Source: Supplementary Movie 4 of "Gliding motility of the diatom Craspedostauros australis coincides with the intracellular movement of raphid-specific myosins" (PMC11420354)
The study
The authors work on living Craspedostauros australis, a single-celled diatom with a rigid silica wall that glides on surfaces. The wall has a long slit, the raphe, with actin bundles beneath it. They tag actin and four myosins (CaMyo51A-D) with GFP, one per cell line, and compare their behaviour inside the cell with the cell's own movement.

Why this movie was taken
It is the CaMyo51B example in a set filming each myosin in a gliding cell. The cell expresses CaMyo51B-GFP and is on a glass coverslip, imaged by TIRF microscopy, which lights only a thin layer next to the glass, so brightness can also change with distance from the glass. Upper panel: GFP (green) and chloroplast autofluorescence (magenta) in the original field. Lower panel: GFP only (grey), each frame shifted and rotated using chloroplast tracking to hold the cell in place and horizontal; the tilted image borders come from this. One frame every 0.1 s, 0 to 25 s, clock printed. Scale bar 5 µm.

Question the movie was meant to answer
How is CaMyo51B-GFP distributed along a gliding cell, and does it move relative to the cell, and if so how?

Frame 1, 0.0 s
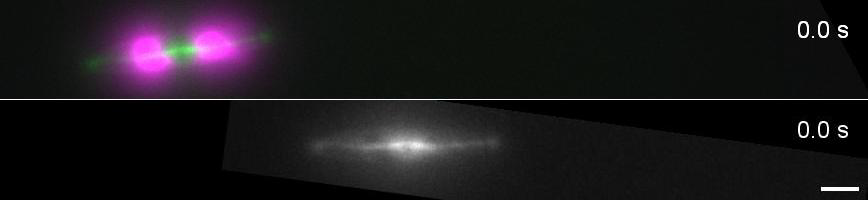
Craspedostauros australis is a boat-shaped diatom that cannot crawl by changing shape, because its silica wall is rigid. Instead it glides with its raphe slit against the surface. In the long-standing model, myosins walk along the actin bundles beneath the raphe and pull, through the membrane, on adhesive mucilage strands that pass out of the slit and stick to the substrate. A motor held to the glass in this way would travel rearward relative to the cell as the cell moves forward. The experiment asks whether CaMyo51B behaves like such a motor, drifts as passive cargo or stays put.

At this moment CaMyo51B-GFP lies along a thin axial line about 25 µm long, as expected for protein at the raphe and its actin. It is most concentrated mid-cell, between the two chloroplasts, and forms small, fainter accumulations at both tips. The softer central haze is probably a cytoplasmic pool, perhaps around the nucleus, though closeness to the glass could also brighten the middle. The line is uneven but shows few clearly separate particles, so much of the motor may be spread out or too crowded to resolve. A single frame cannot show whether the cell is gliding, its direction, or whether the myosin is moving.

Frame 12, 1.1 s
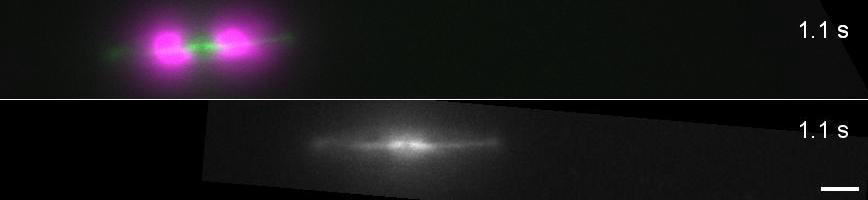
The cell is gliding with one tip leading: its chloroplasts advance about 2.6 µm over the glass in 1.1 s, averaging roughly 2.4 µm/s. The motion is uneven, with a quick advance between about 0.2 and 0.4 s, slower progress until 0.9 s, then a pick-up. The long axis also swings a few degrees. This jerkiness would fit adhesive strands gripping, straining and letting go, but those strands are not visible here.

In the cell's own frame, CaMyo51B-GFP keeps the same overall arrangement, with the mid-cell concentration and both tip accumulations staying in place. These pools are therefore not held to the glass as blocks, because they would have slid rearward by about 2.6 µm, a tenth of the cell's length. That does not show that the motors along the line are still: a pattern fed from the front and drained toward the rear can keep its shape while its molecules move through it. Flow along a nearly continuous line leaves little to track in one second, so movement within it stays open. Small brightness changes mid-cell may only reflect distance from the glass.

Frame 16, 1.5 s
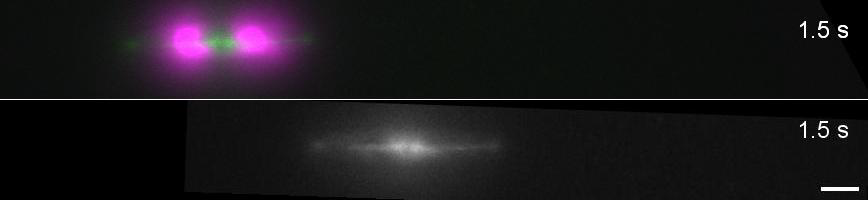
The cell speeds up sharply: it covers about 2.4 µm in 0.4 s, averaging near 6 µm/s, more than double its earlier average. It gains roughly 0.4–0.5 µm per frame until 1.4 s, then about 1.1 µm in the last 0.1 s. Its long axis keeps turning the same way by another 3°. A burst with a turn could follow the release of a restraining adhesion, but more propulsive force would look the same, and neither strands nor forces are visible here.

CaMyo51B-GFP keeps its overall pattern in the cell's frame: the mid-cell pool and both tip accumulations stay put, although anything fixed to the glass would have moved rearward by about 2.4 µm. Faint texture along the line may slip rearward as the cell advances, but 0.4 s is too short to be sure. The pattern as a whole does not reorganise visibly as the cell accelerates. The mid-cell signal looks softer and dimmer at 1.5 s, but motion blur or slight lifting from the glass could explain that without loss of myosin.

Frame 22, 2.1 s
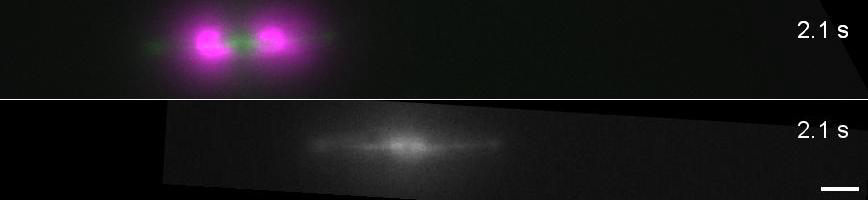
The cell brakes after its burst: it advances about 2.7 µm in 0.6 s, falling from roughly 7 µm/s to about 2–3 µm/s, close to its earlier average. Its long axis swings about 2° back toward its earlier heading. Renewed adhesive grip or drag could slow it this way, as could less propulsive force. The near-simultaneous swing may mean contact with the glass is changing along the cell.

Between 1.6 and 2.0 s the thin axial CaMyo51B-GFP line and the mid-cell pool soften and dim, then partly sharpen again at 2.1 s in the same positions. The line loses about two thirds of its signal while the surrounding haze loses only about a fifth and the chloroplasts do not dim. Brief lifting of the raphe from the glass explains this better than motor leaving and returning. It also makes motion blur a weaker explanation for the dimming noted at 1.5 s, because the signal stays soft after the cell has slowed. The mid-cell and tip pools keep their places, but the line is too dim here to show whether motor moves along it.

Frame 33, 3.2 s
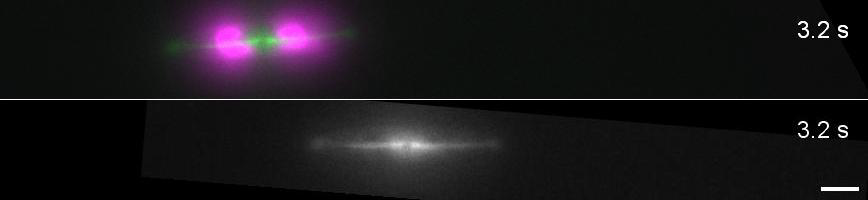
The cell settles into slower gliding while its raphe probably comes back into close contact with the glass. It advances about 2.6 µm in 1.1 s, averaging roughly 2.4 µm/s, with a modest pick-up after about 2.6 s and no burst like the earlier one.

The thin CaMyo51B-GFP line recovers its brightness and sharpness mainly by 2.5 s, along much of the cell at once, without a visible wave spreading from the middle or tips. This supports lifting and re-contact over motor redistribution, though fast local recruitment remains possible. Close contact appears compatible with slower gliding here, but one episode cannot show that adhesion braked the cell.

The sharper view resolves brighter CaMyo51B patches on either side of a darker mid-cell gap, probably the inner ends of the two raphe branches, which in this species are separated by a silica bridge, the central nodule (PMC13056149). These patches and the tip pools hold their places. Along the line between them, faint streaks of signal now begin to be resolved slipping toward the trailing tip at about the cell's own speed, as motors held to the glass would.

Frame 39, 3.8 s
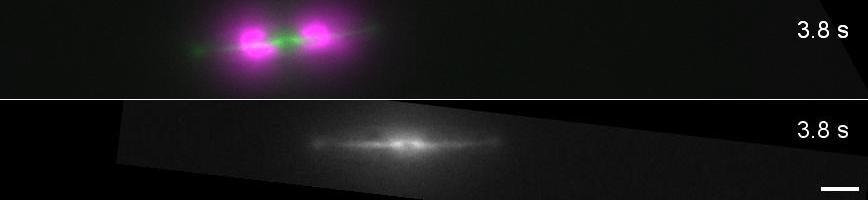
The cell speeds up again: it advances about 3.2 µm in 0.6 s, averaging near 5.3 µm/s, roughly twice its preceding rate. It starts at about 4 µm/s and moves faster but unevenly after 3.5 s. Its long axis swings another 2° or so, away from its line of travel. The earlier burst came with a turn the other way, so no particular turn seems needed for acceleration. The swing may mean that traction acts unevenly along the raphe, but adhesions and forces remain unseen.

Unlike in the first burst, the thin CaMyo51B-GFP line stays fairly sharp. Fast gliding therefore does not require the loss of close contact inferred at 1.6–2.0 s, and that softening was probably not simple motion blur. The paired mid-cell patches and tip pools again hold their places in the cell's frame, where glass-fixed protein would have slid rearward by over 3 µm. Between them, faint streaks on the line still tend to slip toward the rear, though the interval is too short to follow any one of them. A stable pattern and motors moving through it can therefore coexist.

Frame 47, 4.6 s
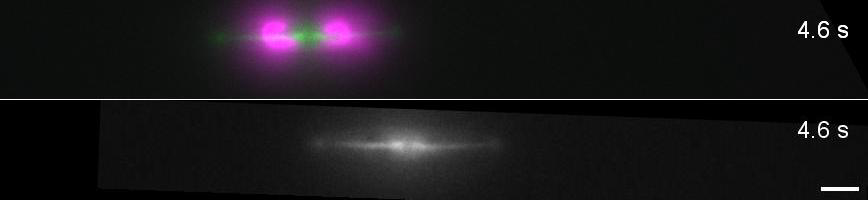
The cell eases out of its second burst and swings into a new heading. It advances about 2.8 µm in 0.8 s, averaging near 3.5 µm/s with no abrupt stop, while its long axis rotates roughly 4–5°. The trailing half moves sideways much more than the leading half, so the cell seems to pivot near its front. Traction concentrated toward the front, with a less constrained rear, could produce this. In tracked cells of this species the rear has been seen to swing around the leading apex just before sharp turns (PMC13056149).

From about 4.1 s, the mid-cell CaMyo51B-GFP becomes hazier and the axial line fades by some 10–15% in both halves. Slight lifting or rolling of the cell would fit this, although the fading is not stronger in the half that swings, so it does not single out the rear. It is much milder than at 1.6–2.0 s.

The mid-cell and tip pools keep their places in the cell's frame. Along the line itself, streaks of signal slip toward the trailing tip at roughly the cell's speed through the slowing and the turn, so some CaMyo51B moves rearward relative to the cell.

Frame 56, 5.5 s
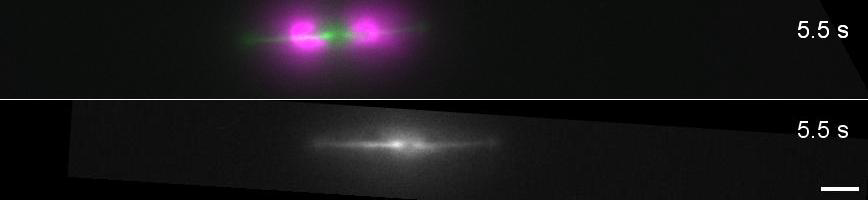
CaMyo51B signal builds up behind the middle of the cell as it speeds up again. The cell moves slowly until 4.8 s, at about 2.5 µm/s, then mostly at 4–6 µm/s, covering about 3.7 µm over the interval. Its axis swings 2–3° back by 5.2 s and then starts to return, so the earlier turn is partly undone.

From about 4.9 s, the CaMyo51B-GFP line brightens by roughly a quarter in the trailing half, and the mid-cell patch on that side becomes clearly the brighter of the pair, while the leading patch and leading line weaken slightly. Settling of the trailing half onto the glass would brighten it, and a see-saw tilt would give the opposite change in front. A rearward transfer of motor would do the same. The second is supported here because fine streaks along the line move toward the trailing tip at about the cell's own speed in both halves.

The paired patches and tip pools keep their places, so this stream runs through a pattern that is otherwise stable. Gliding speed and apparent contact still show no fixed relation: brightening accompanies acceleration here, whereas the first burst led into softening.

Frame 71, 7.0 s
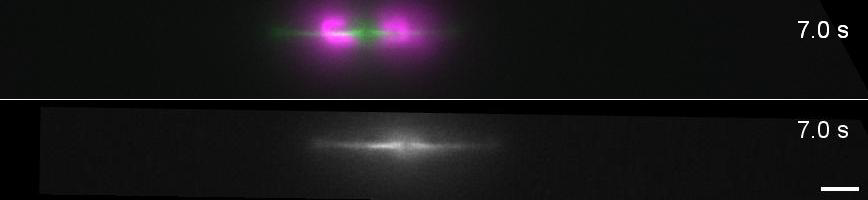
The cell drops from its faster run into steady gliding while straightening onto its line of travel. It covers about 4 µm in 1.5 s, at roughly 3 µm/s until 6.0 s and then near 2.3 µm/s. Its axis turns about 2° by 5.8 s and only another degree afterwards, with the trailing half again moving sideways more. That fits the earlier idea of a pivot toward the front, with traction gradually pulling a looser rear into line, though passive drag could do the same.

The trailing mid-cell CaMyo51B-GFP patch loses its prominence by 5.8 s, and a brighter stretch extends outward beneath the trailing chloroplast. The bright front shifts rearward by about 2 µm, less than the cell's own advance, so part of this signal may be static and a slight roll could contribute. Finer streaks keep sliding toward the trailing tip at nearly gliding speed, which favours motor spreading rearward over a change of contact alone. The tip pools and central haze stay in place, although glass-fixed protein would have slipped back about 4 µm.

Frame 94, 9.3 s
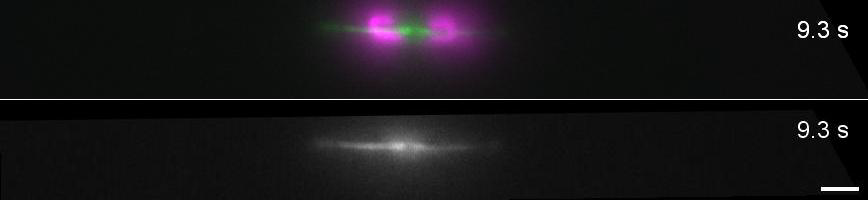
The cell glides slowly, then rebuilds speed: it moves at about 1.7–2 µm/s until 7.4 s and near 2 µm/s until 8.5 s, then reaches about 4 µm/s, covering around 6 µm overall. Its axis turns only about 1.5°, most of it after 8.5 s. Acceleration could follow stronger pulling or the release of a restraining adhesion, and neither is visible.

During the slower phase the paired mid-cell CaMyo51B-GFP patches become distinct again between the chloroplasts, at their former positions, so these are preferred sites to which signal returns. Rearward movement is now clearer: streaks along both halves of the line run toward the trailing tip, about as fast as the cell moves forward. They slow and quicken with the cell, as expected for motors held nearly still over the glass. A broader bright region in the inner leading half also drifts back to the middle by about 9.3 s, when the pair blends into one hazier concentration.

The mid-cell pool stays central, although glass-fixed protein would have slipped back about a quarter of the cell's length. A stable mid-cell pool and a moving population are therefore both present.

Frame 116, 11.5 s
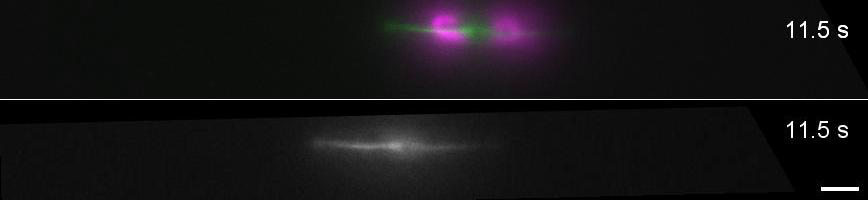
The cell glides on in bursts, with its rear swinging out and back. It covers about 8.5 µm in 2.2 s: near 4 µm/s to 9.7 s, slower (about 2.5 µm/s) to 10.0 s, fastest (5–6 µm/s) to 10.4 s, then easing to about 3.5 µm/s. The axis turns 3–5° by 9.7 s, mainly through sideways movement of the trailing half, then swings back by 11.5 s. Traction near the front with a loosely held rear could produce this wobble, but no adhesions are visible.

The CaMyo51B-GFP line stays sharp at 9.7 s despite the swing, so pivoting does not require the rear to lift. By 11.5 s the trailing half is crisp while the leading half is fainter. A tilt would do this, and the leading chloroplast also dims faster than the trailing one. Motor being carried out of the front would do it too: many streaks now run toward the trailing tip in both halves at gliding speed, through the slow and fast phases alike.

The mid-cell pool remains central, although the cell has now travelled more than its own length. That pool is not a block fixed to the glass, but the streaks show that part of the CaMyo51B on the line is nearly stationary over it.

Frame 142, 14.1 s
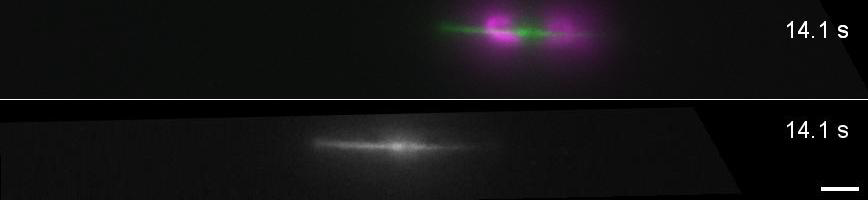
CaMyo51B streams rearward along the raphe line while the cell settles into steadier gliding with only a small, reversible wobble. The cell covers about 7 µm in 2.6 s, staying near 2–3.5 µm/s without a burst or stall, and its axis moves by little more than 1°. Adhesion and propulsion are probably better balanced than in the earlier bursts, though neither is visible.

Streaks pass toward the trailing tip in both halves at about the speed of gliding, so this population barely moves over the glass. One broad bright patch leaves the leading half around 12.5 s and reaches mid-cell near 14.0 s, about 4 µm back, as the cell advances a similar distance. Its arrival makes the mid-cell signal a more compact bright spot, so the pool is at least partly fed from the front.

The trailing half keeps a crisp CaMyo51B-GFP line while the leading half and leading tip stay faint. The trailing line is brighter than at the start even though the surrounding haze has roughly halved, which fits motor being moved rearward. The leading chloroplast also looks more diffuse, so a tilt that keeps the rear closer to the glass probably adds to the contrast.

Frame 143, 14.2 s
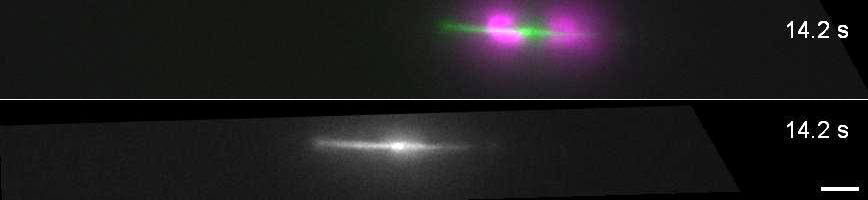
The cell simply keeps gliding, and CaMyo51B does not visibly reorganise. In this 0.1 s it advances only about 0.3 µm, in keeping with its recent 2–3.5 µm/s, with no clear turn.

CaMyo51B-GFP suddenly looks brighter at mid-cell and along the trailing half, but both chloroplasts and the empty glass around the cell brighten in the same frame. A change in illumination, exposure or display scaling therefore explains the jump better than motor recruitment or closer contact, neither of which should brighten cell-free areas. The brightness here should not be compared directly with that at 14.1 s.

The pattern is more informative: the mid-cell pool is still central, the trailing line is still stronger than the leading one, and a faint signal persists toward the leading tip. The brighter view shows motor remaining in the leading half, but no resolved stream. One frame is too short to exclude small movements.

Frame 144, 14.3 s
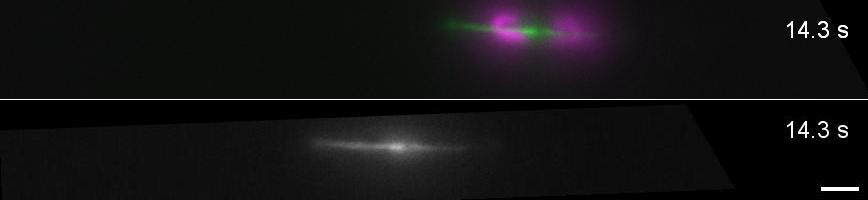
The cell probably quickens a little: both chloroplasts and the mid-cell pool advance about 0.6 µm in this 0.1 s. The bright flash makes the position at 14.2 s less certain, so the average over both frames since 14.1 s, about 4 µm/s, is the safer figure, and it is only modestly above the recent 2–3.5 µm/s. The axis may turn by about half a degree, though that is near the tracking error. Release of a restraining adhesion or stronger traction could quicken the cell, but one frame cannot show a sustained burst.

CaMyo51B-GFP keeps its arrangement through the step, with the pool still central and the trailing line stronger than the leading one. The rearward stream seen before the flash cannot be judged from this single step, because the brightness change is larger than the fine texture of the line.

The GFP, both chloroplasts and the cell-free glass all dim again together. This supports the earlier reading that the 14.2 s jump was a brief change in illumination or exposure, so neither the rise nor the fall indicates motor recruitment or loss.

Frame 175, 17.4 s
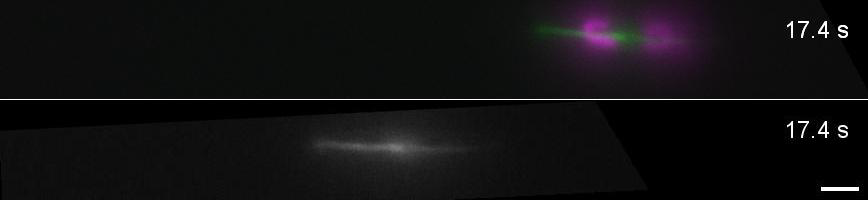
The cell's quickening turns into a sustained faster run: it averages about 4 µm/s over 3.1 s, covering roughly 12 µm. It glides near 4.5 µm/s until 15.3 s, slows to about 2.5–3 µm/s until 16.4 s, then returns to 4.5 µm/s. The axis swings 2–3° by 16.4 s, mainly through sideways movement of the trailing half, and largely swings back by 17.4 s. The slowing and swing overlap, as if traction were briefly uneven along the raphe, though no adhesions are visible.

CaMyo51B moves visibly rearward: the bright patch at mid-cell around 14.5 s passes beneath the trailing chloroplast by 15.3–15.8 s and nears the trailing tip by about 17 s. It covers about 8 µm within the cell while the cell advances about 9 µm, so it stays almost still over the glass, and many finer streaks do the same. Such movement is what the pulling model predicts for motors coupled to adhered strands, although the coupling itself is not seen. A small roll would not carry a patch along the line.

A weaker central pool, the trailing line and the trailing-tip signal keep their places as the patch passes. Bleaching probably explains most of the overall dimming by 17.4 s.

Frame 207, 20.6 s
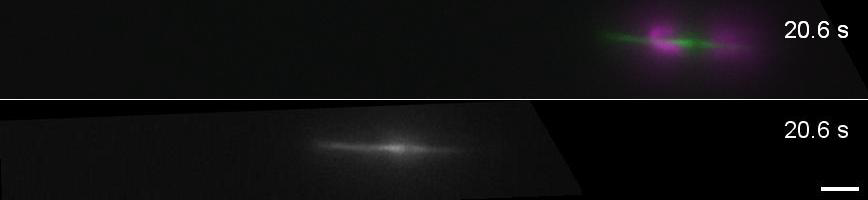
The cell returns to steady, moderate gliding, covering about 9 µm in 3.2 s: near 3 µm/s until 19.0 s, then 2–2.5 µm/s. Its axis swings roughly 2° by 20.1 s and partly back by 20.6 s, without the stall or burst that accompanied some earlier swings.

The rearward CaMyo51B stream continues. A bright stretch just behind mid-cell at about 18.5 s moves back beneath the trailing chloroplast by 20.5 s, some 5–6 µm, while the cell advances about 5 µm. Streaks in both halves move the same way at about that speed. As this stretch leaves, the mid-cell signal becomes compact and crisp again from about 19.5 s, as does the innermost part of the leading line, so new motor may be arriving from the front or the middle may be settling closer to the glass.

Most of the leading half does not recover: its outer line and tip remain faint, and the trailing half still carries about two and a half times as much line signal. Lasting rearward bias of the motor is therefore as plausible as tilt. The trailing-tip signal also fades, and bleaching could contribute. The central pool keeps its place as the stream passes.

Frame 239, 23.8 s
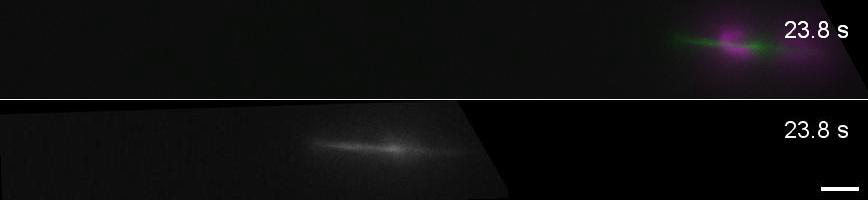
The cell keeps gliding at a moderate pace, covering about 9 µm in 3.2 s, with another reversible swing. It moves near 2.5 µm/s until 22.2 s, about 4 µm/s until 23.3 s, then slower again. Its axis swings roughly 2° by 21.7 s, mainly through the trailing half, and swings back past its starting angle by 23.3 s. The faster stretch accompanies this return, as if traction straightened a loosely held rear, though no adhesions are visible.

The compact mid-cell CaMyo51B-GFP spot softens by 21.7 s as signal again moves back from it: a bright stretch spreads beneath the trailing chloroplast by about 22–22.5 s and continues toward the trailing tip, keeping the trailing line distinct. Fine streaks run rearward at about gliding speed throughout, including as the cell speeds up after 22.2 s. The leading line fades and the leading chloroplast becomes more diffuse, so the front may also have tilted away from the glass. Bleaching and weaker illumination as the front nears the edge of the field add to this, so it is poor evidence of motor loss.

A central pool still keeps its place while part of the motor streams past it.

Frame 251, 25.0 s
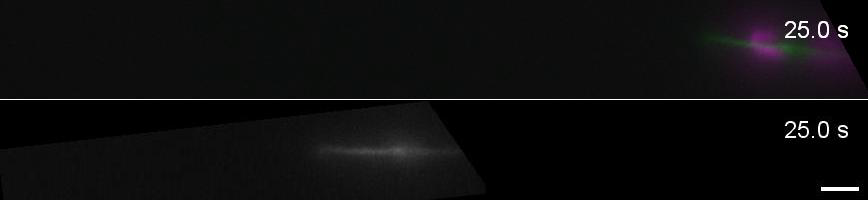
The cell makes one more short burst with a swing before the record ends. It glides near 2.5–3 µm/s until 24.2 s, reaches about 5–6 µm/s by 24.4 s, then drops to roughly 2 µm/s after 24.6 s, covering about 4 µm. The axis turns some 4–5°, mostly between 24.0 and 24.4 s and largely through the trailing half, so the turn begins just before the burst. A loosened rear adhesion could produce both, but none is visible.

CaMyo51B-GFP fades in the outer trailing half and softens mid-cell during the swing, then the line sharpens again beneath the trailing chloroplast, as in earlier lift-and-recontact episodes. In the part of the line that can still be followed, streaks go on moving toward the trailing tip at about the cell's speed. The front is leaving the imaged field, so its signal can no longer be judged.

Over about 80 µm, three cell lengths, a central pool has kept its place while other CaMyo51B has repeatedly run rearward along the raphe line, almost still over the glass. This is the movement expected of a motor that pulls against anchored strands, but being carried by another motor or by moving actin would look similar, so the movie alone cannot show that CaMyo51B drives gliding.

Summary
Craspedostauros australis glides inside a rigid silica wall. In the long-standing model, myosins on actin beneath the raphe pull on adhesive strands that grip the surface. Here the cell travelled about 80 µm, roughly three cell lengths, in 25 s without reversing. It moved unevenly, with bursts (above 6 µm/s at 1.2–1.6 s, 5–6 µm/s at 24.2–24.4 s), a slow phase near 2 µm/s (about 7–8.5 s) and steadier gliding (11.5–14.1 s). Its axis repeatedly swung a few degrees, mostly through the trailing half.

CaMyo51B-GFP formed an axial line, probably along the raphe, with mid-cell and tip accumulations that kept their places. Along that line, streaks and patches of signal moved toward the trailing tip, faint at first and clear from about 7 s. The trailing half brightened (about 5–8 s) while the leading tip faded. The line softened and resharpened at 1.6–2.5 s, probably through brief lifting. Bleaching dims the later record, and the 14.2 s flash brightened cell-free glass as well, so it was not biological.

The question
CaMyo51B-GFP lies along the cell axis as a nearly continuous line, strongest mid-cell and, at the start, with weak spots at both tips. It does move relative to the cell: part of it runs rearward, in both the leading and the trailing half, at about the speed of gliding, so it stays nearly stationary over the glass (within roughly 0.5 µm/s). The clearest case is a patch that leaves the leading half near 12.5 s, crosses mid-cell near 14–14.5 s and approaches the trailing tip by 17 s. No forward stream is seen. These features fade over a few seconds and can drift slightly over the glass, unlike a fixed illumination pattern. The central pool and the trailing-tip signal stay with the cell, so a stable and a moving population coexist, in unknown proportions. The balance along the line shifts from about equal halves to two to three times more in the trailing half, which rearward transport would explain, with tilt, bleaching and uneven illumination contributing. In the same study's CaMyo51B recordings of other cells, the streaks are sparse before a cell starts, appear around its start and run the other way after a reversal. This fits a motor that pulls on anchored strands. The movie cannot show that CaMyo51B supplies the force, since carried protein could move likewise.

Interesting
CaMyo51B forms paired patches flanking a mid-cell gap (clearest near 3.2 s). They probably mark the inner ends of the two raphe branches, which the central nodule separates in this species (PMC13056149). Moving signal appears on both sides and seems to continue across the gap, so motors might be handed from one branch to the next. The pair is moderately certain, the handover speculative. Photobleaching one patch, with actin co-imaged, would test exchange.

The trailing half swings while the front stays closer to course (3.8–4.6, 9.3–9.7, 24.0–24.4 s). Traction may be concentrated near the front; in this species the rear can swing around the leading apex before sharp turns, and the cell can ride on one raphe branch (PMC13056149). The swing is fairly certain, the cause is not. Traction-force imaging or labelled adhesive strands would test it.

Rearward running should empty the front unless motors are returned, perhaps through the cytoplasm. The lasting faintness of the leading half suggests return may lag behind, though the cell may also rock on the glass. Interference reflection imaging with a uniform membrane marker would separate contact from motor content, and photoactivating CaMyo51B at the trailing tip would reveal any return.

